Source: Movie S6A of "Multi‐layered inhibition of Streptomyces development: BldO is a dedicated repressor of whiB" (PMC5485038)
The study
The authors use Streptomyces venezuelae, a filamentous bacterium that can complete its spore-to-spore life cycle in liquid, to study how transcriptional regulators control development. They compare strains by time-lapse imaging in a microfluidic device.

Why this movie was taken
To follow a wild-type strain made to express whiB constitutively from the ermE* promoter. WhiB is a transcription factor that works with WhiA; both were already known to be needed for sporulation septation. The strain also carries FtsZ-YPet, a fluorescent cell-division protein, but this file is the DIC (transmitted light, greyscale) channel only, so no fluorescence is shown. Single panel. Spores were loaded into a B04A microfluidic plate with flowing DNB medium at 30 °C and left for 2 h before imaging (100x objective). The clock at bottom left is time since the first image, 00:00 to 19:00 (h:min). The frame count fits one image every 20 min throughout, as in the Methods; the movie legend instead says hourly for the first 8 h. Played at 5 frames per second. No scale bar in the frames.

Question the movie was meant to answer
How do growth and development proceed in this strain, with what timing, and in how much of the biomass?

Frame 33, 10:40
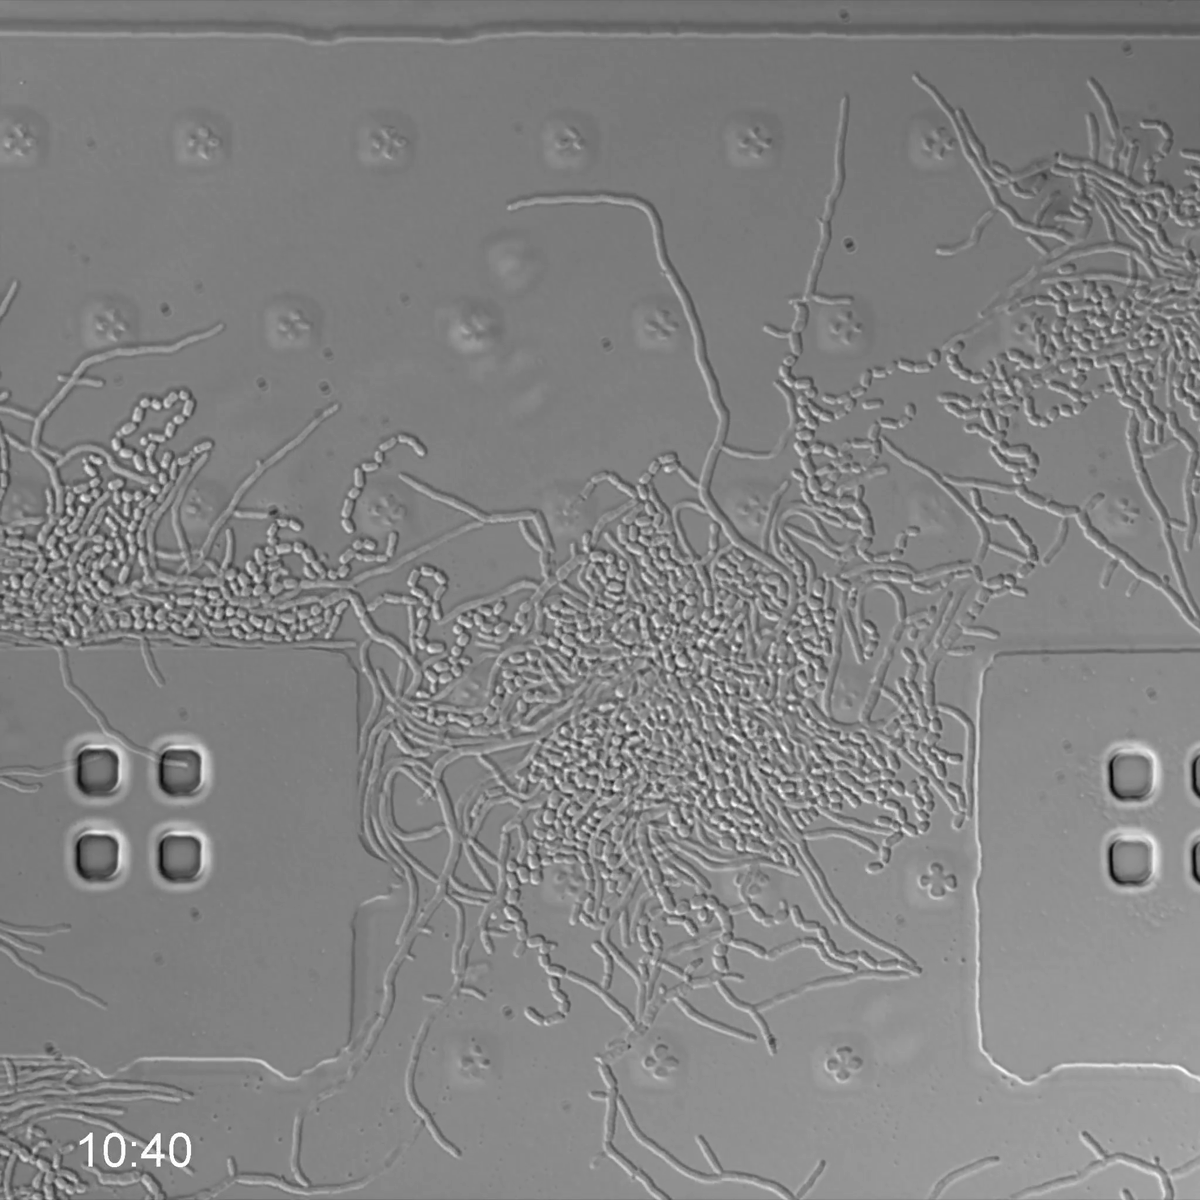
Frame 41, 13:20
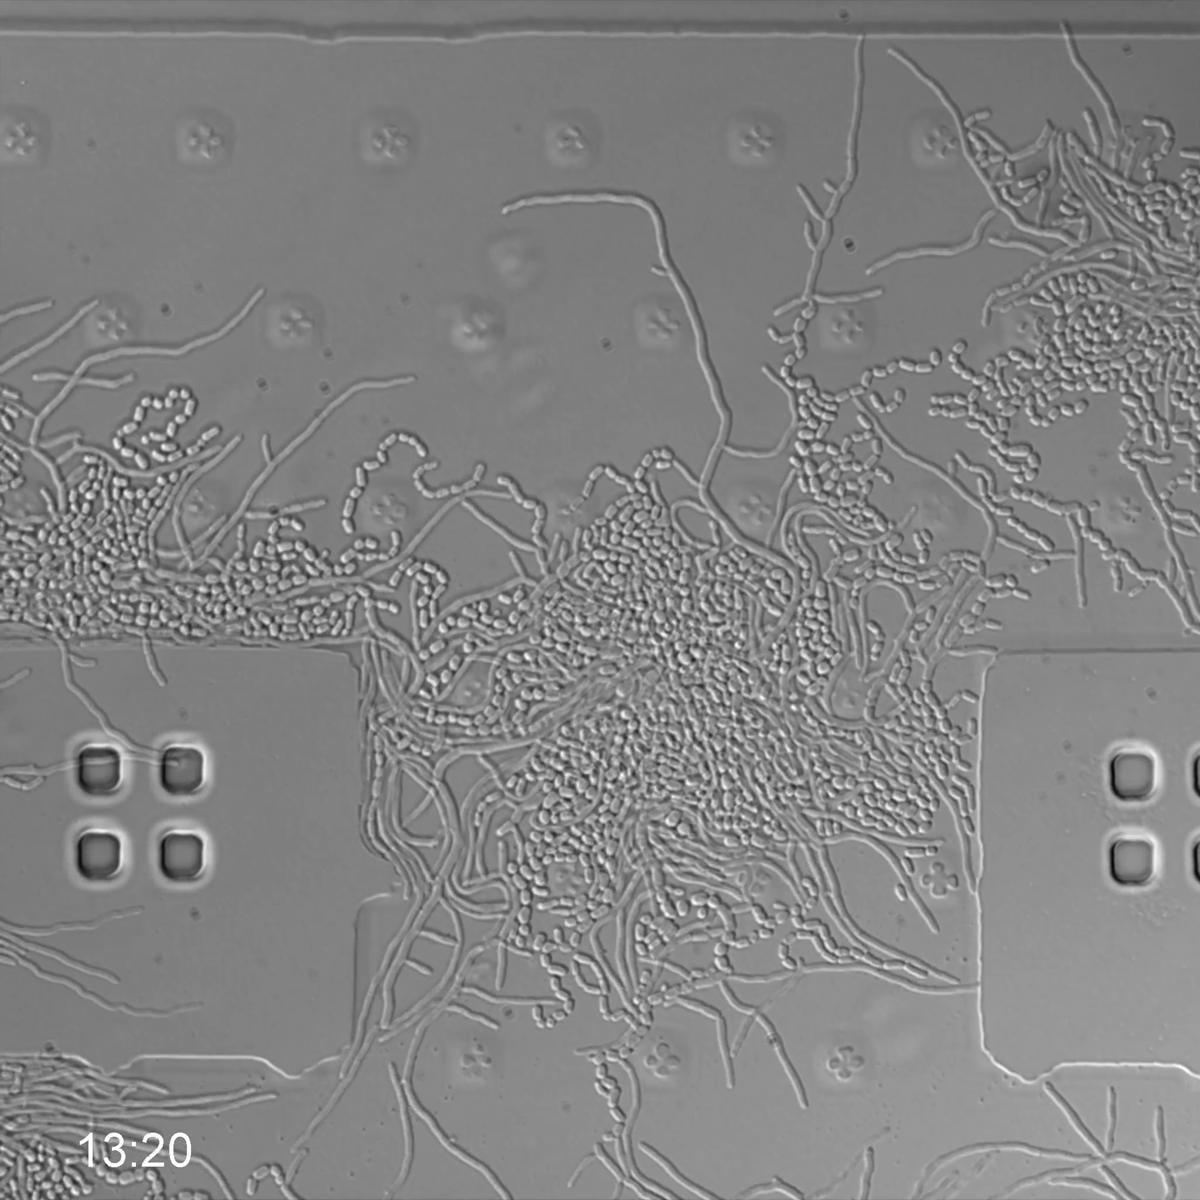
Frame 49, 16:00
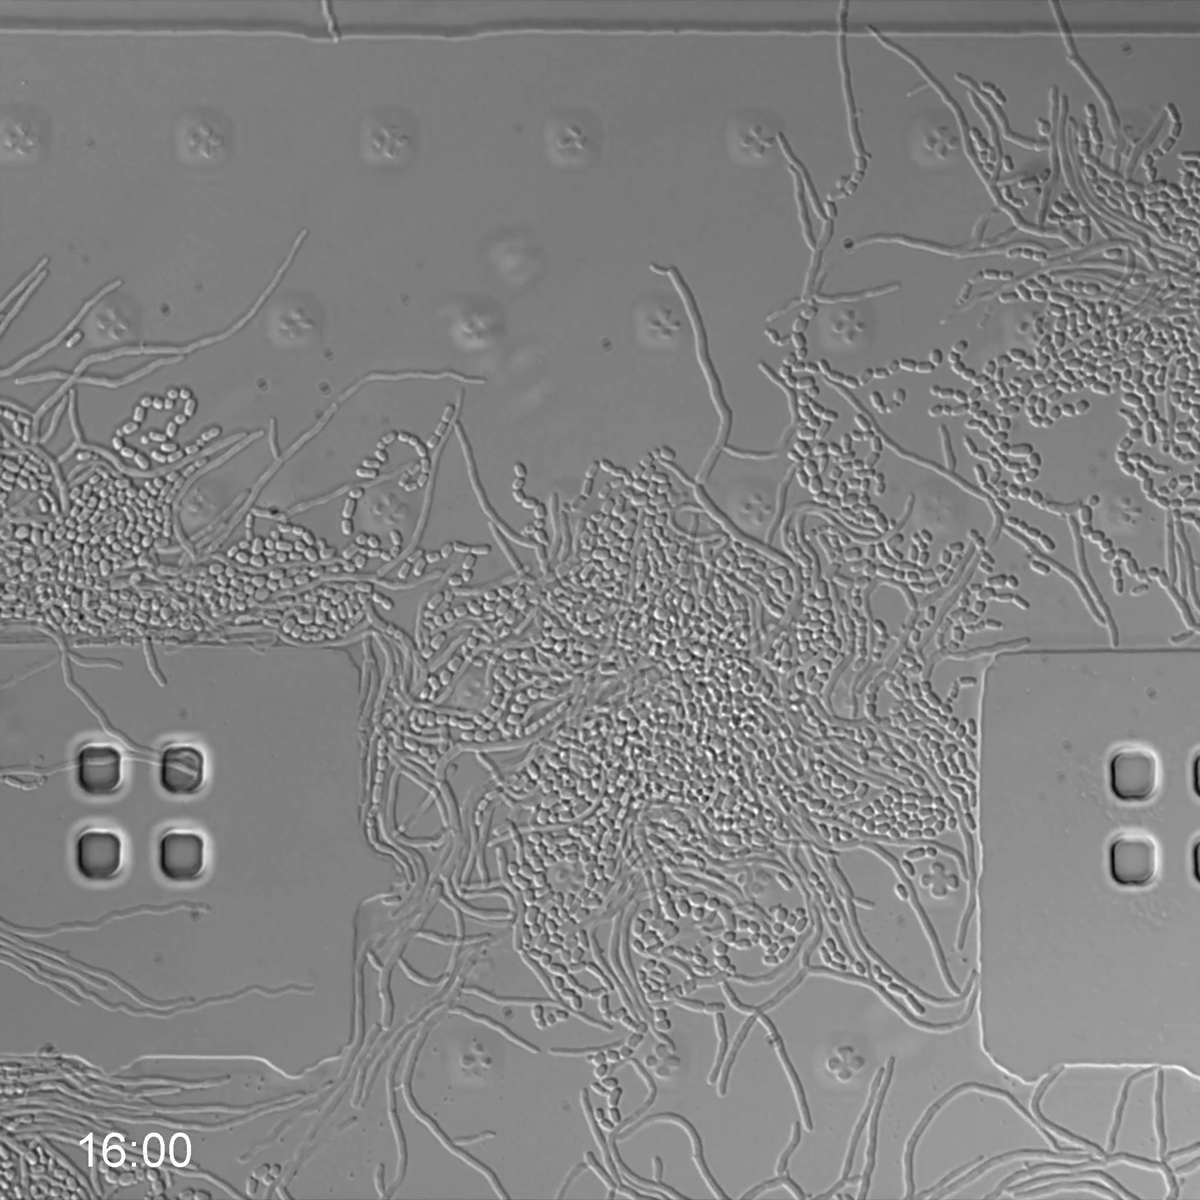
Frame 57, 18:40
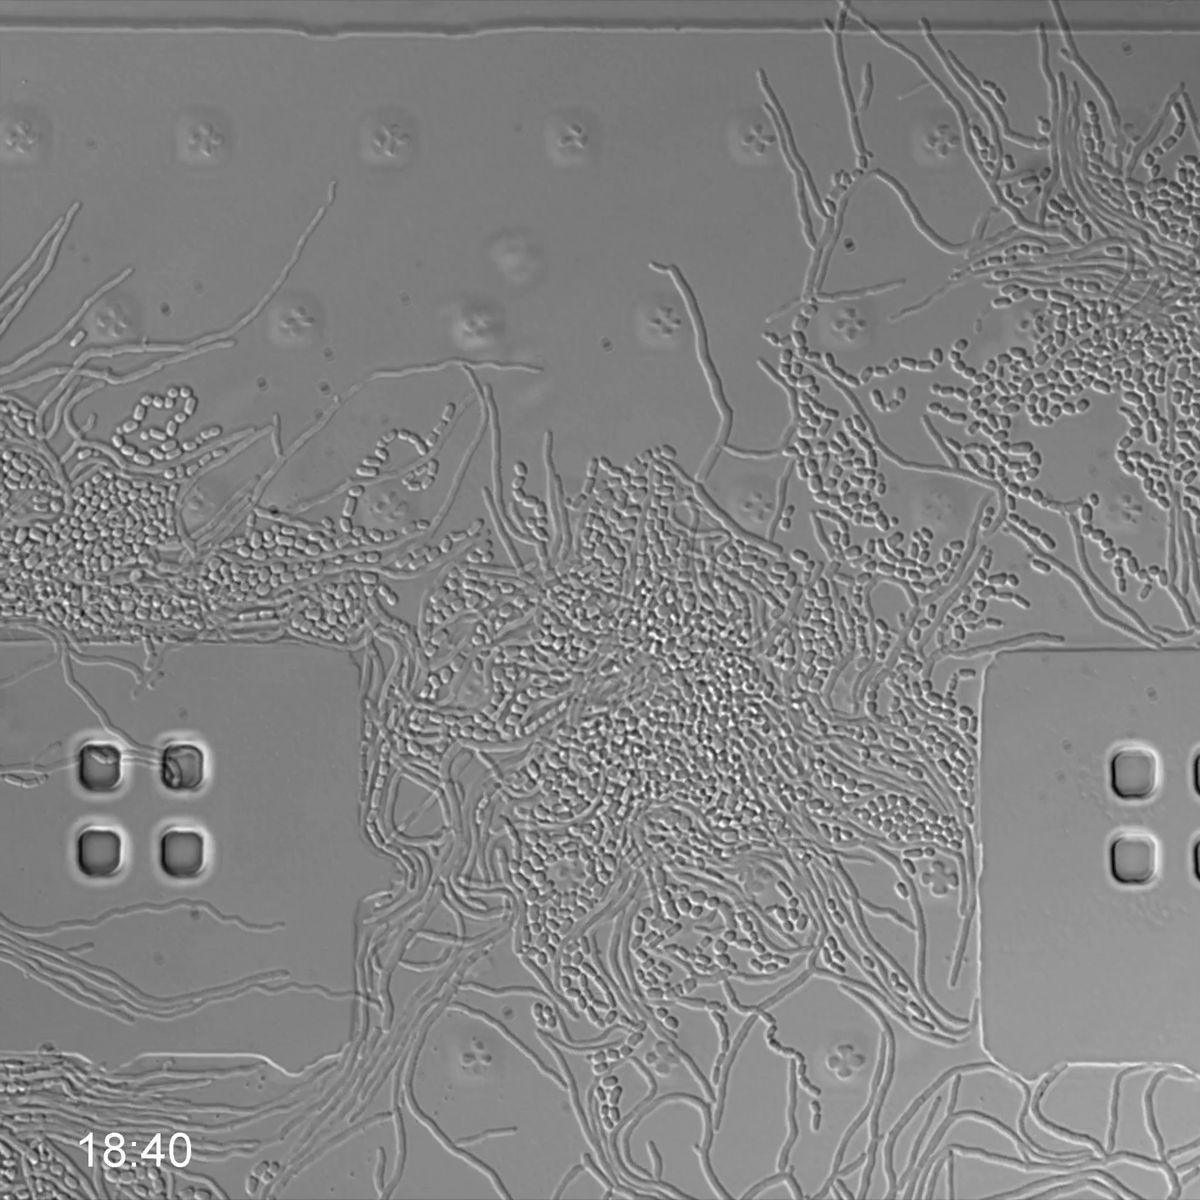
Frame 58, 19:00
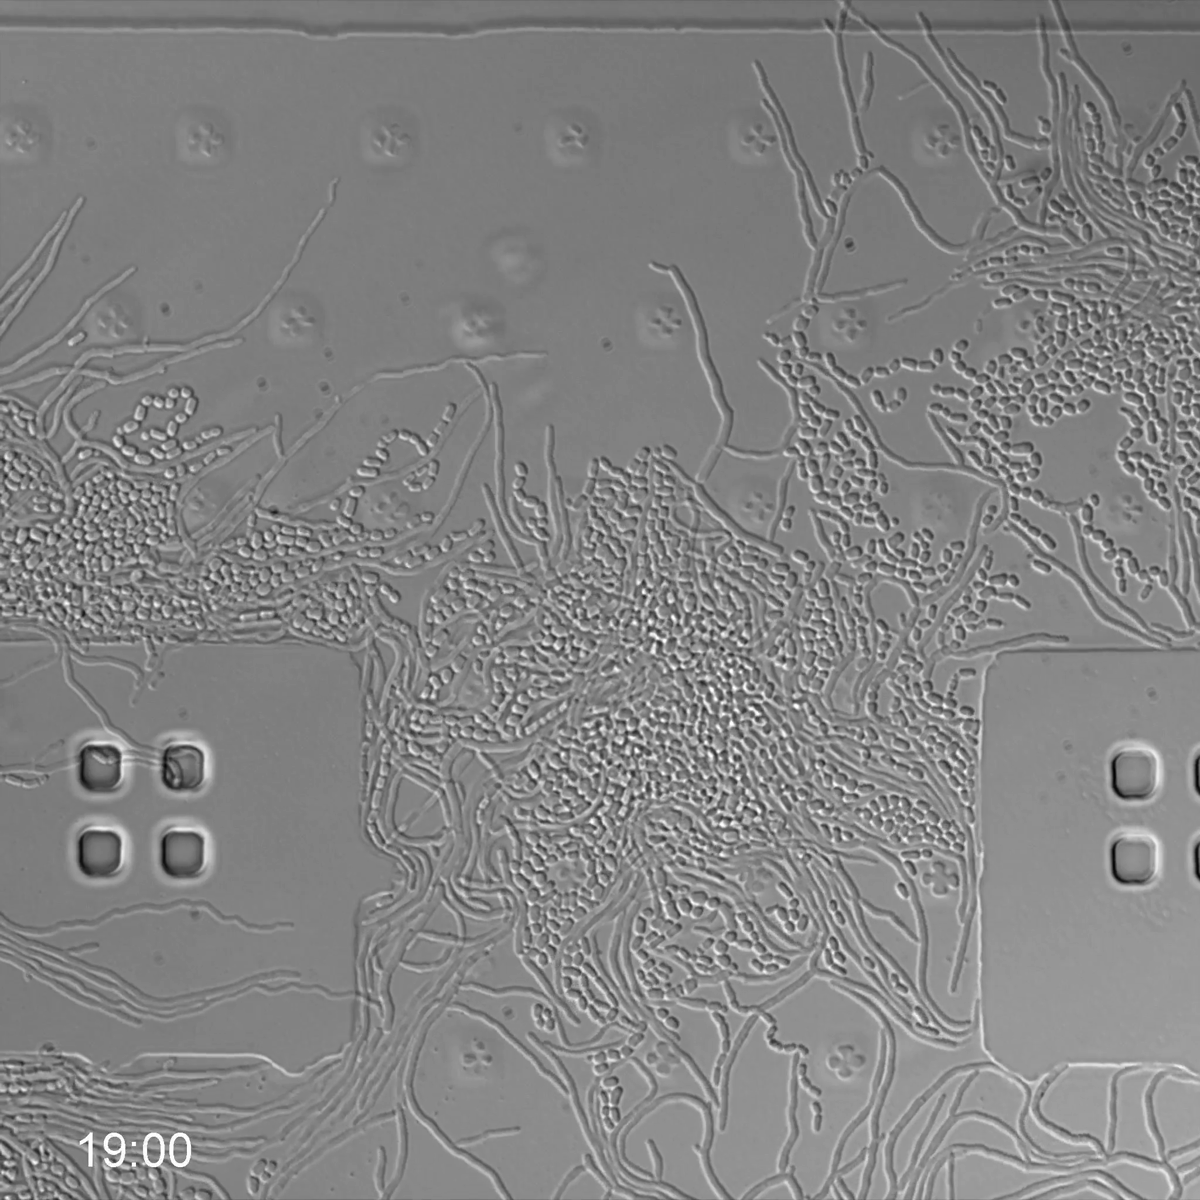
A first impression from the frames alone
One filament carries spore-like chains and growing smooth stretches, in a patchy order. The older stretch becomes a crooked beaded chain from about 09:00 while the tip keeps advancing and side branches form. By 16:00 a second, more distal stretch is beaded, with smooth filament on both sides. All compartments carry the same constitutive construct, and neither age nor distance from the tip orders the conversion. Inference: vegetative cross-walls isolate compartments that differ in active WhiA, in actual WhiB level or in another input. A growing compartment beside a divided one also suggests that division in one part does not stop polar growth along the whole filament.

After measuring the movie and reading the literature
Neighbouring stretches of one filament choose different fates
In one traced Streptomyces filament engineered to make the sporulation factor WhiB all the time, the oldest stretch turned into spore-like chains, the next stretch stayed smooth and grew branches, a stretch further out turned into spore-like cells about six hours later, and the tip kept growing until it left the picture.

Untested first: no membrane dye, WhiAB reporter or ermE* reporter exists in these files, so cross-walls and the cause of the pattern are inferred. The measured claim rests on 1 of 1 traced filament; the neighbouring leading hypha, watched by eye, stayed smooth and did not show the order.

A Streptomyces hypha is a long tube divided by occasional cross-walls. When it sporulates, FtsZ forms a ladder of rings and the tube becomes a chain of spores. This strain makes WhiB constitutively, and the source paper reports early, abundant ladders across the culture.

The companion FtsZ-YPet movie covers the same field, offset by 144 pixels. The observation holds. The oldest stretch had a ladder by 07:40 and was beading by 08:40. The next stretch stayed smooth to 19:00 and put out elongating branches. A third, younger stretch formed a ladder at 12:20-13:40 and beaded from 14:40. The filament was continuous beforehand; a neighbour lay against it only later. The outer part kept growing: tip-to-ring distance rose from 66 to 169 pixels in four hours, while tip advance slowed.

FtsZ-YPet rose about fourfold in the distal stretch and stayed flat in the middle. As WhiA and WhiB activate ftsZ, this suggests a difference upstream of septation, but ftsZ has other regulators. The upper border falls at a ring first seen about four hours before the ladder. Against a firm cross-wall reading, that ring faded in between, the lower border's ring faded too, one persistent ring lies inside the smooth part, and agreement at one border could be chance about one time in five.

By eye, the bldO mutant shows beaded segments beside smooth growing ones, and wild type shows ladders beside single-ring stretches. These were not counted, and the whiA movie could not be traced. The looser pattern is thus not peculiar to this construct; the skipped middle was traced once.

The interpretation is partly supported. Segment-level timing is the best account. Active WhiA, WhiB amount, BldD state, branching and nutrients cannot be told apart.

The source paper does not describe this; Fig. 3C shows the field at low magnification. The idea is known: without cross-walls ladders spread through the mycelium, and SepX work proposed that compartments order development. Growth arrest with Z-ring formation is known for selected hyphae. What is left as new is one filament with a skipped stretch and a growing tip despite constitutive whiB.

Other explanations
1. Overlapping separate hyphae: about 3%. For: a neighbour crosses late. Against: the filament is continuous from frame 22 and both chains precede close contact.
2. Distal beading is breakage or lysis: about 7%. For: some distal cells fade; sharp bend at frame 45. Against: an FtsZ ladder with similar spacing precedes it by 1-2 h.
3. Simple base-to-tip age gradient with a late middle: about 10%. For: basal first. Against: the middle is older than the distal stretch yet has no FtsZ rise to 14:20 (measured) and is smooth at 19:00.
4. Local segment differences without a cross-wall barrier (FtsZ or nucleoid domains, local nutrients, branching polarity): about 15%. For: both border rings faded; branches emerge near the middle rings. Against branching as sufficient: basal side branches form ladders themselves.
5. Unequal ermE* output: untestable here; a possible cause within the main account.
6. Exposure, focus or bleaching: under 5%. All stretches share the frame, and DIC agrees.

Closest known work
Nearest: PMC8748795 (SepX, 2022; opened, passages): wild-type S. venezuelae ladders form in the tip compartment after growth stops; without cross-walls they spread through the whole mycelium, and the authors propose that compartments promote ordered progression. Same: compartments confine the developmental step. Left as new: in one filament with constitutive whiB, ladders behind a growing tip, with a stretch between them skipped.
PMC4852455 (ParA/ParB, 2016; opened): extension of sporogenic hyphae stops as Z rings form; FtsZ-YPet rises about 42 min earlier. Same: FtsZ rise, then ladder, then spores. Differs: selected hyphae sporulating as wholes; here an unladdered tip part grows on.
PMC4850268 (WhiB ChIP-seq, 2016; opened): WhiA and WhiB need each other, activate ftsZ, and are needed for growth arrest; no single-filament data in the passages read.
PMC6428758 (BldC, 2019; opened): early ladders and hypersporulation of the entire biomass.
PMC4909990 (not opened; abstract opening): physiologically distinct compartments separated by cross-walls.

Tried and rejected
Overlap of hyphae (rejected by tracing). Passive pushing (rejected: tip-to-ring distance 66 to 169 px). Automatic tip finding failed at frames 39-42 (picked other objects); values not used. The row-maximum measure on the left leading hypha (60-74 a.u.) probably included clump and side hyphae; not used, so that hypha is by eye only. Middle-stem width 7-8 px throughout: no widening, so stem growth itself is not claimed, only branch and tip growth. No micrometre scale assigned. My first draft gave 5% for chance agreement of both borders with rings; withdrawn, because the lower border's ring is insecure.

